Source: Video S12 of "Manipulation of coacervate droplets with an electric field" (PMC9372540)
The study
The authors make liquid droplets (coacervates) by mixing two oppositely charged polyelectrolytes, mainly the polycation PDDA and ATP, then move the dense phase into deionized water and vortex it to make a droplet suspension. They apply DC or AC electric fields and film how single droplets and groups of droplets respond. There are no cells in this system.

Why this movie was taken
It is a close view of droplets already assembled into a thick chain, which the authors call a bundle; a companion movie shows a thin chain. Single grayscale panel, apparently confocal fluorescence: droplets are bright and the surrounding water is dark. The label is probably dye-tagged bovine serum albumin loaded into the droplets, but this is not stated for this movie. Field strength and frequency are also not stated; the chain experiments used square-wave AC fields, often at 100 kHz. The chain runs horizontally across the frame. 75 frames, printed clock 0.00 to 30.34 s, about 0.4 s apart. Scale bar 5 µm.

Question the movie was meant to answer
How do the droplets, and the chain as a whole, behave over time in a thick chain?

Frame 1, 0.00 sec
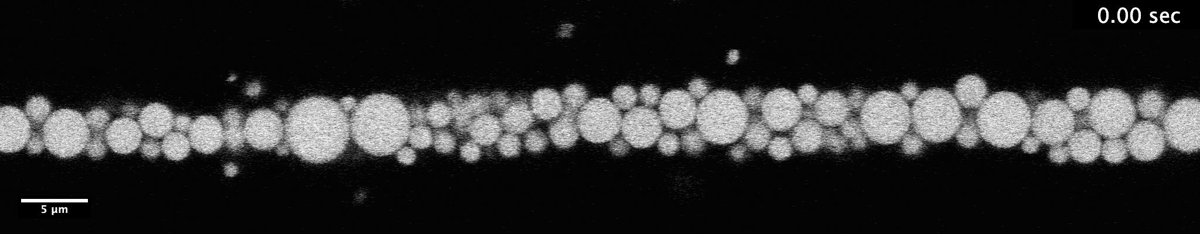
The system is a suspension of PDDA/ATP coacervate droplets: polycation and nucleotide condense into a dense liquid that stays separate from water and carries the fluorescent label, probably tagged albumin. Transfer to deionized water is known to stabilize such droplets against fusion, probably through an ion-poor, altered surface layer. In an AC field, each droplet's mobile ions and surface charge should polarize faster than the surrounding water does. The induced dipoles then attract end to end and repel side by side, so chains form along the field, which presumably runs along this bundle. The movie asks whether droplets held together this way stay put, rearrange or merge.

At the start the bundle is already assembled. Droplets from about 1 to 5 µm form a continuous band several small droplets wide, while the largest span almost its full width. Small droplets sit in the crevices between large ones, where local fields are probably strongest, and blurred neighbours show that the bundle also has depth. Nearly every droplet is round and evenly filled, and a dimmer seam separates the two largest, so they are packed closely but remain distinct. Only a few small droplets lie free outside, suggesting that most nearby material has been collected.

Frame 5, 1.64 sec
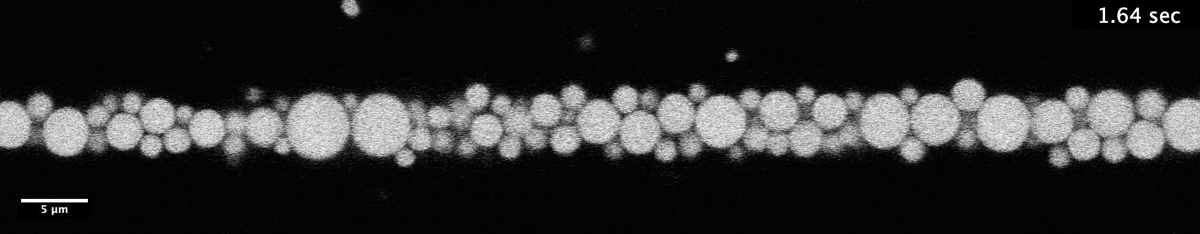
The bundle behaves as a loose assembly: its large droplets keep their order and nearly the same spacing over 1.6 s, while the small ones shift in the crevices around them. Well to the left of the largest pair, a small droplet beneath two larger neighbours sharpens and another comes into focus above them. Nearer the pair, a small lower-edge droplet sharpens by 1.23 s and blurs again by 1.64 s. The crowded stretch right of the pair changes more, with small droplets fading and sharpening at its edge. Because these droplets change focus without lasting changes in the larger ones beside them, they are probably moving in depth around the bundle rather than growing or dissolving.

Thermal motion probably drives this jostling, since small droplets feel less drag and their weaker induced dipoles hold them less tightly. Dipolar attraction still confines them. No merger is visible; even tightly packed neighbours stay round and separate, consistent with a surface barrier to fusion. Free droplets drift in and out of focus nearby, but none can be followed joining the bundle.

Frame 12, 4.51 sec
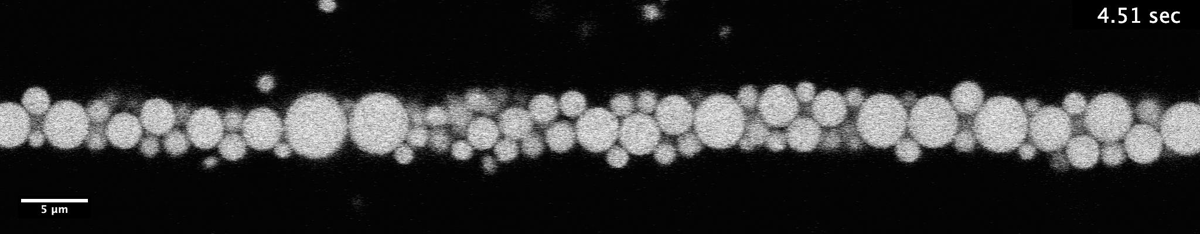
The bundle keeps its backbone while its small droplets continue to rearrange, so it acts as a fluctuating assembly whose large members are held much more firmly. Over these 2.9 s the large droplets keep their order and stay within about 0.3 µm along the bundle, though several wander by 0.5 µm or more across it. Being firm along the line and looser across it is what end-to-end dipolar attraction would produce. Beneath one touching pair of mid-sized droplets, a small droplet fades, then a sharp one occupies the same crevice by 3.28 s and stays. Whether it is the same droplet returning or a replacement cannot be told, but its persistence suggests that the crevice is a favoured site, probably a local field maximum. Above that pair, two small neighbours trade sharpness, consistent with movement in depth.

Just left of the largest pair, one small droplet hovers about a micrometre outside the bundle without docking. Side-by-side dipole repulsion could keep it off, though diffusion alone could explain so short a stay. On the opposite side, a small droplet emerges from beneath the lower edge by 3.28 s and sits against it. The crowded stretch right of the pair remains the most mobile, and no fusion is visible.

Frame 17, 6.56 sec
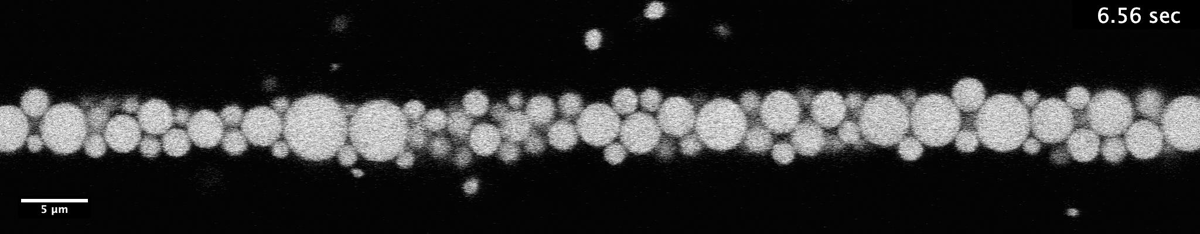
The bundle exchanges small droplets with its surroundings at its edge while its large droplets stay locked in order, so small droplets appear to be held only weakly. A small droplet at the lower edge of the crowded stretch moves outward step by step, ending about 2 µm from its starting position and clear of its neighbours; it blurs briefly at 6.15 s, so its identity is probable rather than certain. Thermal motion probably carried it off from a weak binding site, perhaps with help from side-by-side repulsion.

In the opposite direction, a small droplet comes into focus in the crevice beneath the two largest by 5.33 s and stays, again suggesting that gaps between large droplets are favoured sites. It probably slid in from another depth. A still smaller droplet sharpens just outside it without docking. The droplet that hovered left of this pair fades from 5.74 s while still off the bundle, so it was not captured in view. No merger is visible.

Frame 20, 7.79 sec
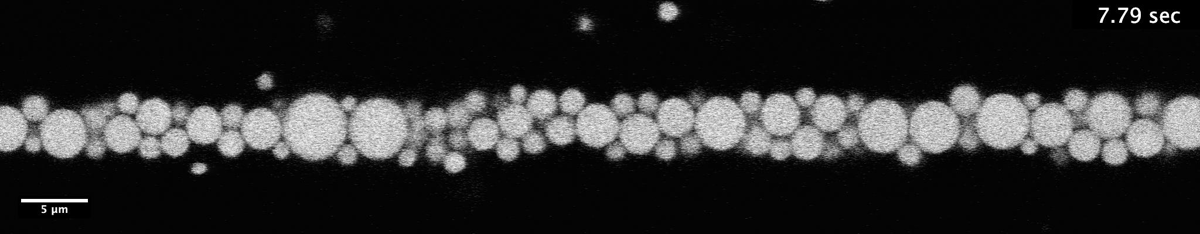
The bundle keeps its core intact while droplets at its edge move through the focal plane, and the small droplet that had left is not recaptured in view. It stays clear of the crowded stretch through 7.38 s, then vanishes from its site at 7.79 s, leaving only a faint haze below the bundle, so it probably drifted in depth. A different small droplet, already at the lower edge nearby, sharpens as it shifts outward by about half a micrometre, and should not be mistaken for the stray returning.

Within that stretch, an upper droplet shows a smaller, dimmer cross-section by 7.79 s while its larger lower-right neighbour sharpens. Such opposite changes fit droplets sliding or rolling past one another in depth rather than exchanging material. The droplet beneath the two largest keeps its crevice, supporting a stable binding site. Two free droplets left of that pair, one on each side of the bundle, sharpen nearby without docking. No merger is visible.

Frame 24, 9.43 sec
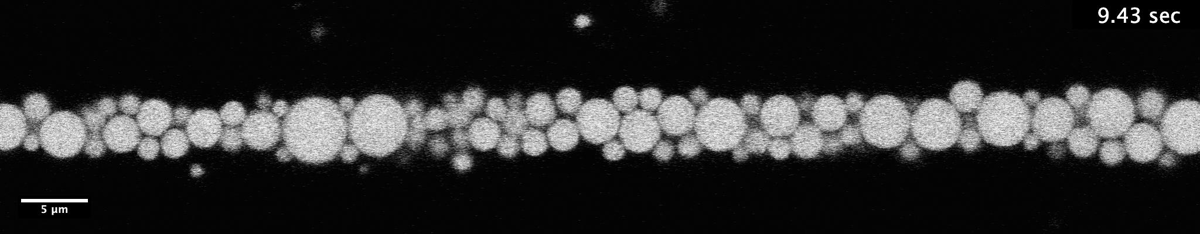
The bundle now appears to capture a droplet from its surroundings, the first such event that can be followed in view. The small free droplet just left of the largest pair dims at 8.20 s as it nears the upper edge; by 8.61 s a droplet sits against the bundle there, and it remains, faintly, beside another small one at 9.43 s. The inward path of about 1 µm makes this probably the same droplet, drawn by the field gradient once diffusion brought it close. Its counterpart on the lower side hovers without docking, so being nearby is not enough.

In the crowded stretch, a mid-sized central droplet progressively loses its sharp outline while a small droplet emerges at its upper left by 9.02 s and its lower-right neighbour sharpens. This continues the sliding in depth noted earlier, and shows that mid-sized droplets take part too. Large droplets keep their order, the largest pair keeps its seam, and no fusion is visible.

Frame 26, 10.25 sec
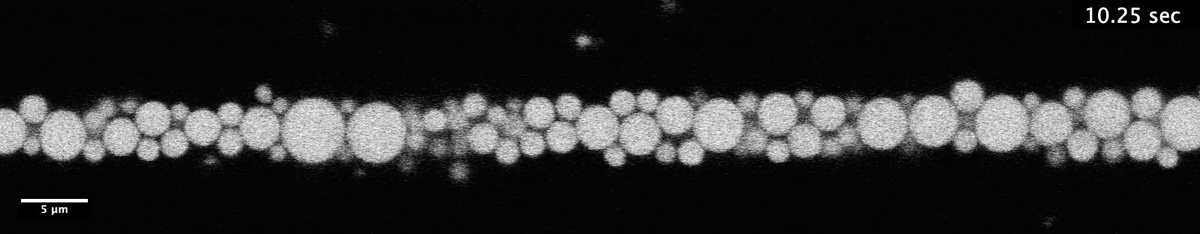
The bundle's largest droplets visibly shift against each other, so the backbone is flexible as well as cohesive. From 9.43 s the right member of the largest pair slides about half a micrometre toward the lower edge while its partner barely moves, bringing their centres nearly level along the bundle, as they had often been earlier. That alignment is the one head-to-tail dipoles favour, so the pair may be fluctuating about it, although pushes from mobile neighbours or thermal motion could also produce so small a shift. The droplet in the crevice beneath them fades during this shift. It was probably displaced in depth, so this site is less secure than it looked; absorption is unlikely, as the pair's seam persists.

The capture noted at the upper edge now looks provisional: a droplet there, probably the same one, sharpens and moves outward by about half a micrometre. The crowded stretch's lower-edge droplet also moves outward, then blurs. The free droplet below, left of the pair, approaches by about 1 µm but fades without clear docking. Attachment at the edge therefore seems weak and reversible. No fusion is visible.

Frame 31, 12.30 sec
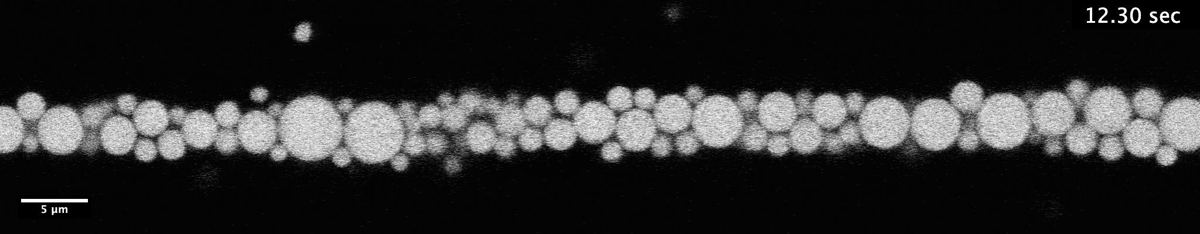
The bundle keeps replacing small droplets at its favoured sites while its large members hold their order. A small droplet is again sharp in the crevice beneath the two largest by 11.89 s, and another settles at the right member's lower right. The crevice therefore remains attractive even though its occupants come and go; whether the earlier droplet returned cannot be told.

Edge binding proves uneven. The droplet at the upper edge left of the pair stays within about half a micrometre of its site, nearing the bundle and then easing outward, so it is loosely tethered rather than lost. The one below moves out by about 1 µm and blurs, never having docked. Farther off, a free droplet drifts about 2 µm alongside the bundle with little approach, probably beyond strong attraction.

In the crowded stretch, the upper mid-sized droplet blurs after 11.07 s and its central neighbour then dims, probably as the group shifts in depth. No fusion is visible.

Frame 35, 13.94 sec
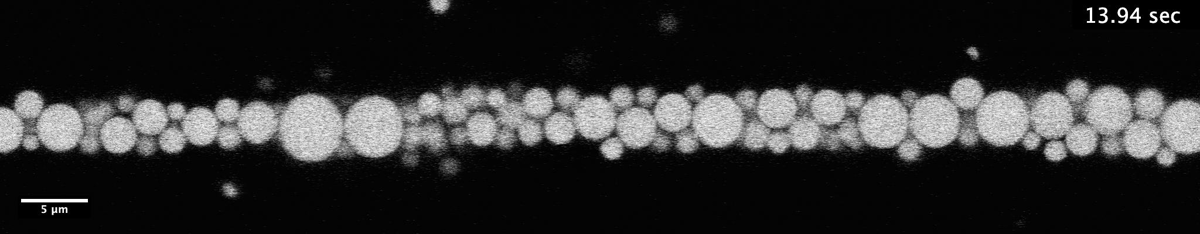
The bundle loses some crevice occupants and gains others while its large droplets keep their order, so small-droplet binding is reversible at individual sites. Both small droplets beneath the largest pair hold until about 13.12 s, then fade, the outer one edging slightly away. They probably slipped out of focus. As they go, the pair's right member, which had slipped about 0.4 µm below its partner, moves back until the two are level again by 13.53 s. The pair therefore keeps returning to the end-to-end alignment that dipoles favour, with small sideways excursions that are probably thermal.

Farther right, a droplet sharpens again beneath another pair of large droplets by 12.71 s and stays. This crevice held a sharp droplet until about 8 s and only dim or shrunken cross-sections since, so one bound droplet may simply have moved in depth.

The free droplet above the largest pair turns inward, coming about 3 µm closer while dimming. Field-gradient attraction could contribute, but diffusion could also do this, and it has not docked. The stray below moves outward. The tethered upper-edge droplet fades near its site. No fusion is visible.

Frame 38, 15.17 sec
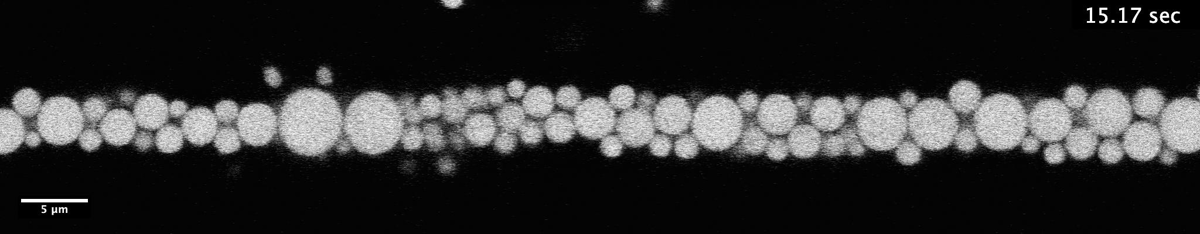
The bundle again holds droplets near its surface without firmly binding them. The loosely tethered droplet above the left of the largest pair regains focus, but about half a micrometre farther out and still clear of the bundle. The free droplet that had come inward sharpens at 14.35 s, then closes to within roughly half a micrometre of the left large droplet, with a dark gap remaining. Both are probably in a weak balance of dipolar attraction, side-by-side repulsion and thermal motion. The stray below comes inward by about 1.5 µm but fades before any docking is visible.

Crevices continue to differ in how well they hold droplets. The droplet beneath the right-hand large pair has kept its site since about 12.7 s, whereas one beneath the largest pair sharpens at 14.76 s and dims again by 15.17 s. In the mid-right stretch, an upper crevice droplet sharpens and fades while its larger neighbours keep their arrangement. No fusion is visible.

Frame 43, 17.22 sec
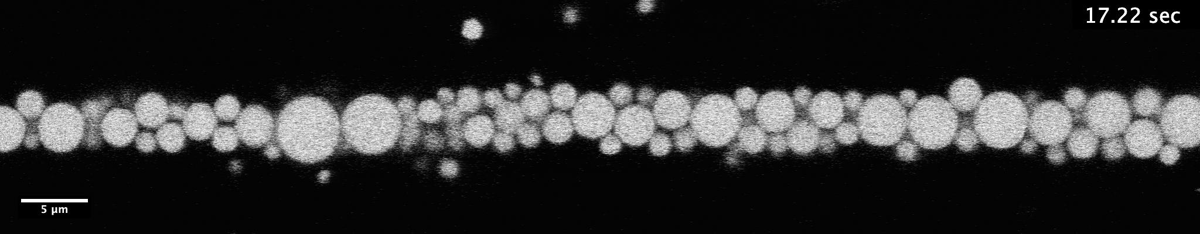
The bundle draws one of its loosely held droplets into a crevice, while others hover at its surface. The upper-edge droplet left of the largest pair moves inward by about 1 µm through 16.81 s, into the notch between the left large droplet and its smaller neighbour, then fades there. It was probably pulled by the field gradient and slipped in depth, so its binding remains unproven. The other upper droplet reaches the large droplet's surface at 15.99 s but lies farther out at 16.81 s, consistent with weak binding away from crevices.

On the opposite side, a small droplet comes into focus in the lower notch by 15.99 s and stays. Two strays below remain separated by dark water. The left large droplet shifts about half a micrometre toward the lower edge, more than its partner does, another sign of a flexible backbone.

A free droplet above the bundle comes about 2 µm inward after 16.40 s but is still several micrometres away, so diffusion or slow drift could explain its approach. No fusion is visible.

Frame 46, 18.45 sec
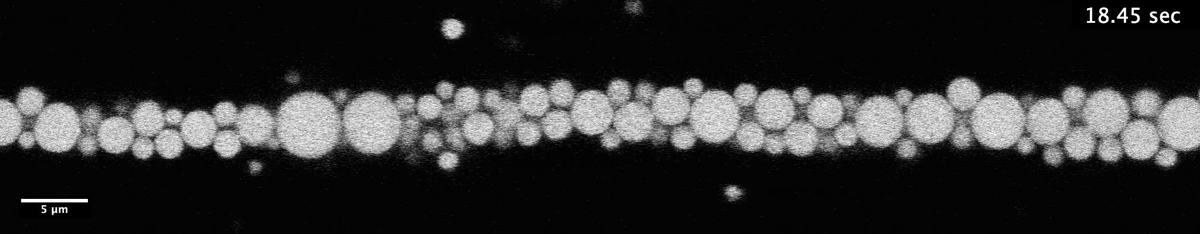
The bundle loses a small droplet while most of its chain keeps its order, the clearest detachment so far. Right of the crowded stretch, a blurred droplet at the lower edge sharpens by 17.63 s and moves outward at each step, ending about 2.5 µm farther out across open water. Such steady departure suggests that side-by-side dipole repulsion assisted thermal motion, though diffusion alone could manage it. A tiny droplet above the crowded stretch also moves outward and dims.

Crevices meanwhile gain and lose occupants: small droplets come into focus in two upper notches, while the one in the lower notch left of the largest pair fades after 17.63 s.

The left large droplet moves back toward the upper edge as the mid-sized group beside it shifts about half a micrometre the other way, so neighbouring segments flex independently. The free droplet above now slides along the bundle without approaching, favouring diffusion or drift over attraction. No fusion is visible.

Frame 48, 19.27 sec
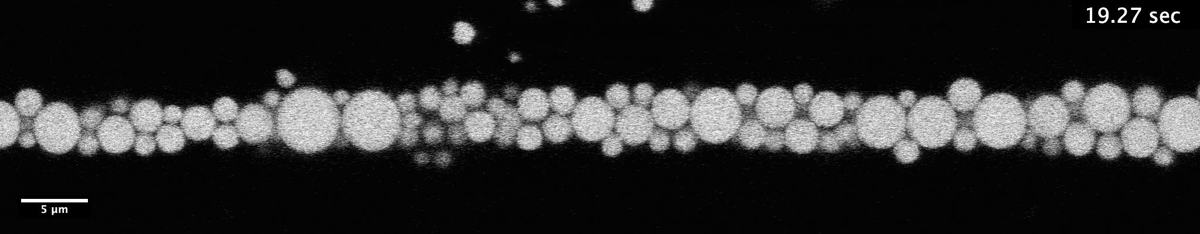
The bundle draws small droplets toward the notches on the left of its largest pair, and one of these notches shows an occupant again. In the upper notch, where the loosely tethered droplet dimmed at about 17 s, a small droplet appears faintly at 18.86 s and is sharp by 19.27 s. It is probably not the tethered one: a faint body persists at that notch until 18.04 s, then one of similar brightness lies about 1 µm farther out at 18.45 s and sharpens there without docking by 19.27 s. The new occupant may instead be the small droplet seen deeper in the notch beside that droplet at 9.43 s, returning to focus. On the opposite side, a stray moves inward by about 1.4 µm and dims toward the lower notch, leaving only haze, so capture there is likely but unproven.

The droplet that detached on the right fades at the same distance from the bundle, probably drifting in depth rather than returning. In the crowded stretch, the lower-edge droplet blurs and two dim ones lie there by 19.27 s. The second had already been a faint body beside it, so this is two droplets changing depth, not one dividing. The droplet beneath the right-hand large pair keeps its crevice, and no fusion is visible.

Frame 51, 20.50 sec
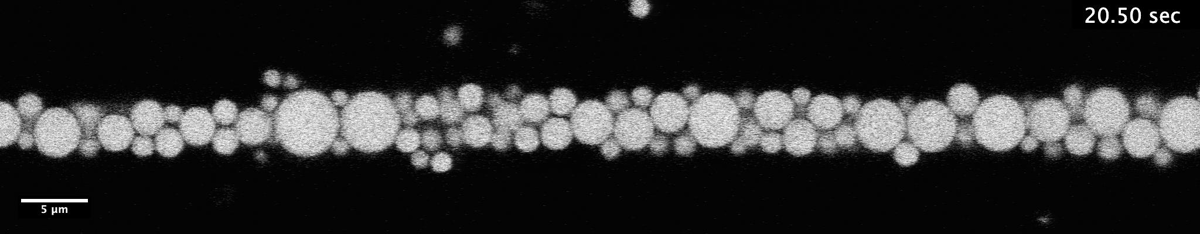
The bundle now holds small droplets as short side-by-side files along its edges, probably because induced dipoles attract head to tail along the field. Beneath the crowded stretch, the two dim droplets sharpen into separate round bodies by 20.50 s, staying about 1.7 µm apart, close to contact. A neighbour against the right member of the largest pair also sharpens, so this part of the lower edge probably moves through the focal plane together.

Above the left notch, the undocked droplet slides about 1 µm along the bundle while a smaller one comes into focus beside it; the notch keeps its occupant beneath them. In the lower notch, a droplet is sharp at 20.09 s, then dims and edges outward by 20.50 s. If it is the earlier stray, it arrived but was not firmly captured.

The crevice beneath the largest pair briefly shows a sharp occupant again. Large droplets keep their order, and no fusion is visible.

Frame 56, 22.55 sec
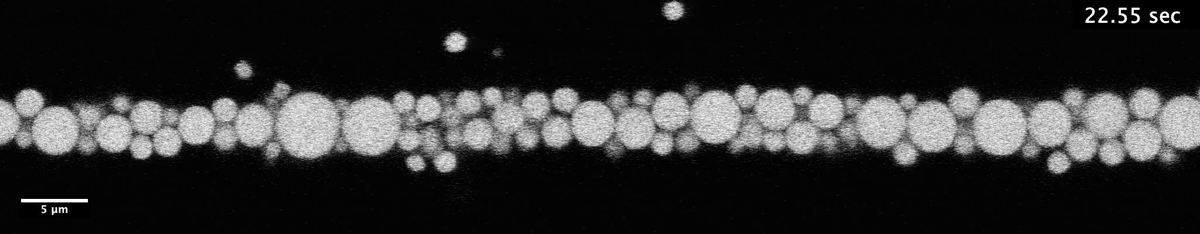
The bundle keeps its backbone while a small pair at its surface comes apart, so the head-to-tail attraction I proposed for those droplets was either too weak to hold them or not the reason they were together. Above the left notch, the two undocked droplets separate from about 1.5 to 3 µm. One drifts outward along the bundle, while the other turns inward and dims against the left large droplet by 22.55 s. Thermal motion probably outweighed their small induced dipoles. The file beneath the crowded stretch lasts longer, though its gap widens in the last step.

Toward the right end, a dim droplet beneath a large one sharpens and works about 1 µm outward, ending beside a mid-sized neighbour. It was probably squeezed or rolled from deeper in the bundle, and it has not clearly detached.

The upper left notch loses its sharp occupant as a dim droplet appears in the lower one. The droplet beneath the right-hand large pair stays put. Free droplets above drift without docking, and no fusion is visible.

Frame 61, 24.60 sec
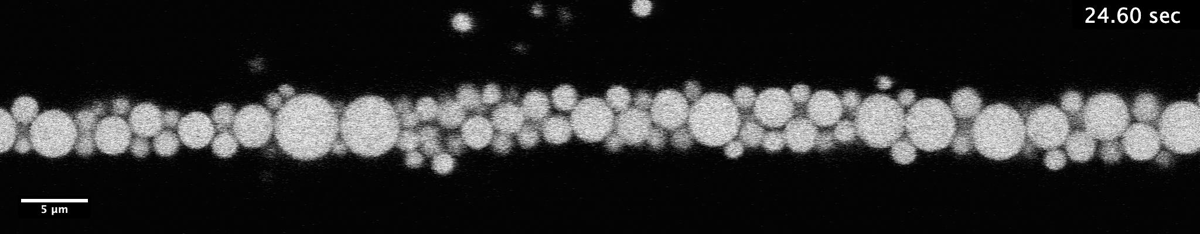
The bundle holds some edge droplets at their sites while losing others, so retention depends on the site. The droplet that turned inward against the left member of the largest pair stays close to that surface for the whole 2 s; its dimming was therefore not loss. In the opposite lower notch, two small droplets can be told apart: one sharpens in the notch by 22.96 s and then dims in place, probably moving in depth, while a dimmer one just outside it drifts outward by about 1 µm and nearly fades. Only the notch droplet has a crevice to hold it.

The file beneath the crowded stretch first closes almost to contact by 22.96 s, then reopens. That fits weak attraction repeatedly overcome by thermal motion, so its earlier widening was not a lasting separation.

Farther right, a small droplet comes into focus beneath a large one by 23.37 s and stays. Another emerges above the right-hand large pair from 23.78 s and eases outward to a narrow gap, while the crevice droplet beneath that pair stays put. The droplet near the right end remains beside its neighbour rather than detaching. Large droplets keep their order, and no fusion is visible.

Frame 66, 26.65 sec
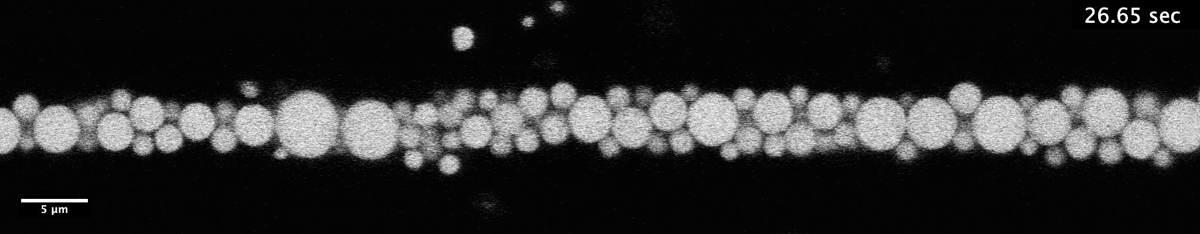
The bundle keeps exchanging small droplets, with one returning as another fades. At the lower left notch, the occupant is no longer visible from 25.42 s. The droplet that had drifted outward there turns inward, covering about 1.5 µm and touching the left large droplet at the notch's mouth by 26.65 s; a drift off the bundle can evidently be reversed, by the field gradient or by diffusion. On the opposite side, a free droplet comes inward by about 1.8 µm but stops roughly half a micrometre from the bundle. The droplet held against the left large member fades at its site.

The droplet above the right-hand large pair works outward by about 1.5 µm and nearly vanishes, so its hold there was weak, while the one beneath that pair stays put.

Near the left end, a small droplet in an upper crevice sharpens, fades and sharpens again at the same spot. It is probably one bound droplet bobbing in depth, so fading alone is poor evidence of loss. The backbone holds, without visible fusion.

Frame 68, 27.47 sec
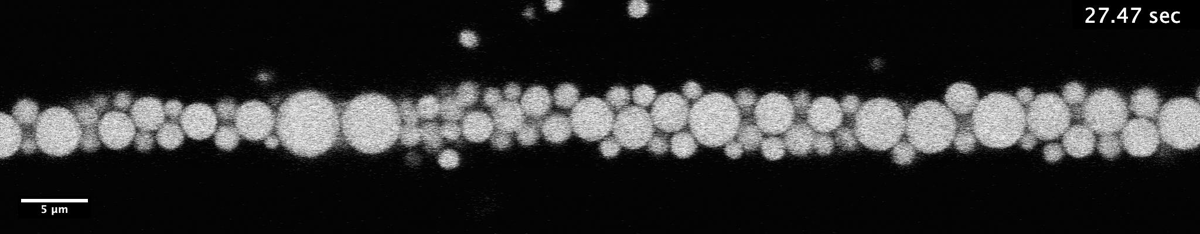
The bundle seats the returning droplet in the lower left notch, while the free droplet opposite leaves without docking. The notch droplet sharpens at 27.06 s, then moves inward by about 0.7 µm to rest between the left large droplet and its smaller neighbour. This is the clearest arrival yet at that site, probably helped by the strong local field there, although how long it will hold is unknown. The droplet on the upper side, which had stopped just short of the surface, instead moves about 1 µm outward and a similar distance along the bundle as it dims.

Beneath the crowded stretch, one member of the file shrinks in cross-section and fades almost in place while its partner stays sharp, so it probably moved in depth; whether it detached cannot be told. Within the right-hand large pair, the right member shifts about 0.3 µm downward as the next large droplet shifts upward, a small flexing that leaves their crevice droplet in place. No fusion is visible.

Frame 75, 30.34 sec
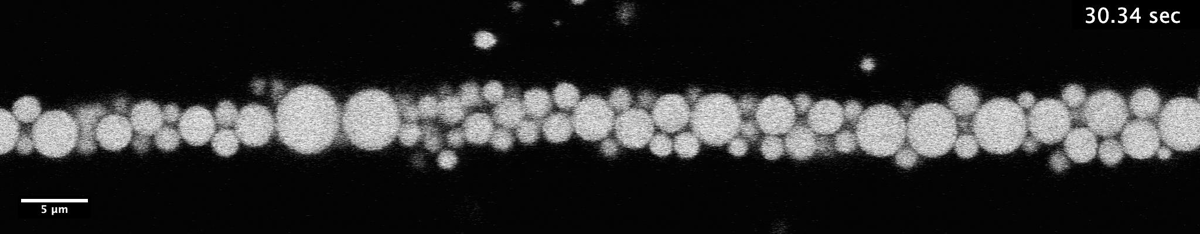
The bundle ends the movie as a cohesive but fluctuating assembly: its large droplets have kept their order for 30 s, with no fusion visible. Over the whole movie, neighbouring large droplets that touch kept their spacing along the bundle to within about 0.05 µm, while their sideways offsets fluctuated by 0.2 to 0.3 µm, so the backbone is stiff along the probable field axis and softer across it. Right of the crowded stretch, a dim droplet beneath two large neighbours sharpens by 29.11 s and stays beside another, as two droplets along the upper edge there fade. The right-hand large pair sinks about half a micrometre toward the lower edge, bending the line locally.

At the upper left notch, the droplet I described as leaving instead turns back inward by about 1 µm by 28.70 s and lingers at the surface, where a second emerges beside it. The lower notch's new occupant flickers in place and is out of view by the end; whether it left or sank in depth cannot be told. Beneath the crowded stretch, the faded file member reappears, so it had not left. The crevice under the right-hand large pair has shown a droplet almost throughout, the clearest small-droplet case of lasting occupancy. Strong attraction between large droplets probably sets the backbone, while small ones remain close to thermal escape.

